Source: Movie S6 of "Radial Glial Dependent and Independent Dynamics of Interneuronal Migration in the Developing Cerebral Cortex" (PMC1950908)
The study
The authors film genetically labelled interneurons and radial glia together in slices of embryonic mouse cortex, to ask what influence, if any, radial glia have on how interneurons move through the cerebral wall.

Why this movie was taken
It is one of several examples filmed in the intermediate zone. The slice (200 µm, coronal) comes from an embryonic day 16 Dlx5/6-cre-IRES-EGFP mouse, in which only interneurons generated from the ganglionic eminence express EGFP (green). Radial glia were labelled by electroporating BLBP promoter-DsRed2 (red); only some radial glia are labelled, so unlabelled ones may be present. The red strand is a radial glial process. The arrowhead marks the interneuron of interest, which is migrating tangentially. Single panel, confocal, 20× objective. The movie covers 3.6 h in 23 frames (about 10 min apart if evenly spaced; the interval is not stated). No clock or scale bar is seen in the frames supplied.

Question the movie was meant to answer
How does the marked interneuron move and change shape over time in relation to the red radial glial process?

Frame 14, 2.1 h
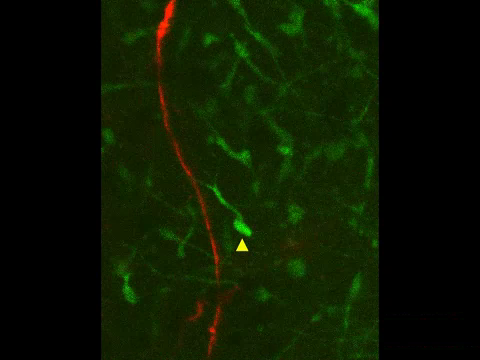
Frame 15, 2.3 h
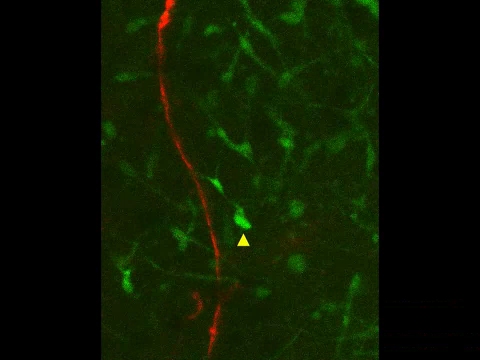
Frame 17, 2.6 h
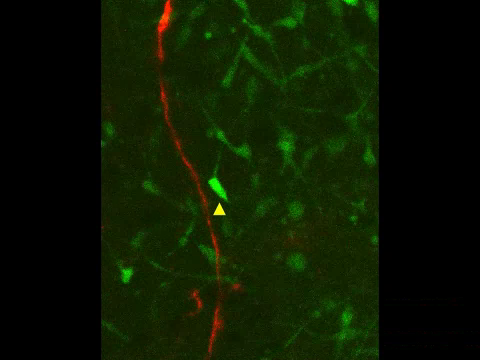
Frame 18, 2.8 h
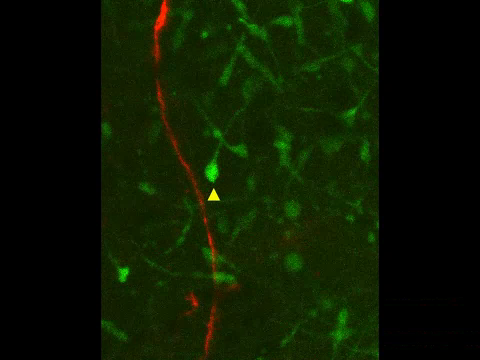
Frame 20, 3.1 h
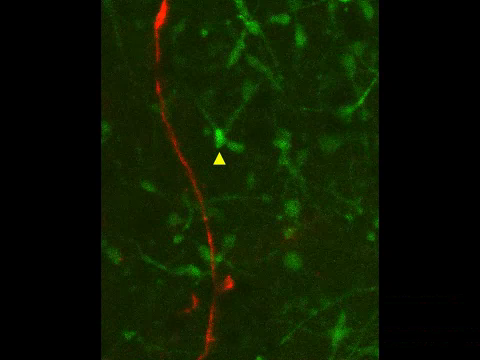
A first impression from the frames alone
Glial side extension reaches the interneuron neurite tip, then compacts after the soma passes. Seen: at about 2.1-2.6 h the dim side extension points toward, and nearly overlaps, the end of the neurite spanning the glia. A soma lies there at 2.8 h. As that soma leaves across the glia (2.9-3.1 h), the extension becomes brighter and compact, and it is a dense mass by 3.6 h. Inference: the glia may respond to interneuron contact and passage, making influence two-way. Focus change or phototoxic blebbing are strong alternatives.

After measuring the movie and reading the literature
Glial side branch swells after a neuron passes
Once, a short side branch on a glial fibre lay beside the spot where a migrating neuron crossed and then swelled into a bright lump as the neuron left, but it was already there and changing before the neuron came, and a similar lump grew in another movie far from any bright neuron, so a reaction to the neuron is not shown.

What cannot be tested comes first: this is one event in one optical plane, with no z-stack, no calcium signal and no series of passages. The two contingency checks that could be run both went against a glial response to the neuron.

The sequence itself is real. A side branch is present on the glial process from frame 1, fades and blurs to frame 13, and is redrawn as a thin oblique process in frames 14-15. In frames 16-18 it is 0-2 px from a crossing interneuron in projection; the soma lies over the glia at frame 18 and is about 15 px away by frames 21-23. Red beside the shaft rises from about 4.5k (frames 14-15) to 16.2k (frame 20) and 32.5k (frame 23), and a second measurement agrees. The upper shaft and two tissue landmarks are steady, so gain and whole-field focus do not explain it. 'Compacts' is wrong, because area grows from 81 to 278 px. The supposed neurite tip is more likely where the cell leaves the focal plane (inference).

Against a response to the neuron: the rise starts at frames 16-17, before the soma is in plane, and the branch in frames 1-3 was about as bright as at frame 19 with no bright interneuron near it. The left-hand branch forks and hooks from frames 7-8 with no soma on it. At the second soma overlap on the same shaft, red beside the shaft stays at or below 162, so swelling followed 1 of 2 overlaps; that second site had no side branch to begin with, so it is a weak control. In S7 a drift-corrected red mass grows from 0.9k to 41.8k with the nearest bright green 26-46 px away, although dim somata are closer and the object may differ in kind. S5 is ambiguous, and S3 and S4 gave no example in sampled frames: 0 of 4 movies repeat the sequence.

In favour of a response: the largest step falls within two frames of the soma leaving, at the place it was touching in projection.

The best account is ordinary remodelling of a glial branch, partly moving into the plane, that coincided with one passage. Local z-motion, contact response and blebbing or DsRed2 aggregation remain open.

The source paper describes moving endfeet and scores only interneurons; neither its text nor Figs 1, 2, 3, 8 and S1 shows this event. A review states that radial glial processes show dynamic extensions along their length and carry swellings. What is left as new is a single coincidence in time. Z-stacks of membrane-labelled glia, comparing matched branches with and without passages, would settle it.

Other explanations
1. Local z-motion alone (about 15%). FOR: single projection; the branch blurs and dims in f8-13; the shaft at its base is faint; the left branch's peak dips and recovers over similar frames (p99 111 at f6, 51 at f12, 112 at f18). AGAINST: landmarks and upper shaft steady; shape changes as well as sharpness.
2. Contact-evoked glial response (about 10%). FOR: 0-2 px projected gap at f16-18, then growth. AGAINST: 1 of 2 overlaps here, 0 of 4 other movies; rise starts before the soma is in plane; similar brightness in f1-3 without a neuron.
3. Blebbing or DsRed2 aggregation (about 10%). FOR: lumpy bright outline at f23; DsRed2 clumps readily (established knowledge); debris-like red puncta in S5. AGAINST: the shaft stays continuous and the left branch does not round up.
4. GFP bleed-through: rejected; red is highest with the soma about 15 px away.

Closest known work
NEAREST OPENED: PMC7822038 (review; passages read): basal processes 'display dynamic extensions along their entire length' and carry swellings with trans-Golgi proteins. Same: moving extensions and swellings on radial glial processes. Differs: no passing interneuron as trigger in the passages read. Left as new: one coincidence in time with an interneuron passage, cause untested.
PMC1950908 (source, opened): moving glial endfeet contact interneurons. Differs: endfeet, and effects scored on the neuron.
PMC6589654 (passages read): protrusions on cultured radial glial processes, mean 6.2 µm, ANO1-dependent. Differs: culture, no interneurons.
PMC9974137 (passages read): myosins control endfoot branching and interneuron organisation. Differs: endfeet, genetics.
PMC2976289 (Yokota 2010) and PMC4771444 (Rash 2016): not available; known only from a reference list in a check. The first may be closer than anything opened.

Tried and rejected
Whole-field focus or gain: rejected. GFP bleed-through: rejected. First extension measure merged shaft pixels and was replaced, then re-measured independently. Arrowhead edges contaminate the a check control strip at f16 and a check windows 190-230 at f16-19; those values are not used. The S7 figures in a check were not drift-corrected; a check corrects them and the rise remains. The green threshold in a check misses dim neurites, so absence of green there means no bright soma only. Two searches for related radial glia work returned mostly irrelevant hits; none of the searches showed a paper on contact-evoked radial glial swelling, within the open collection only.

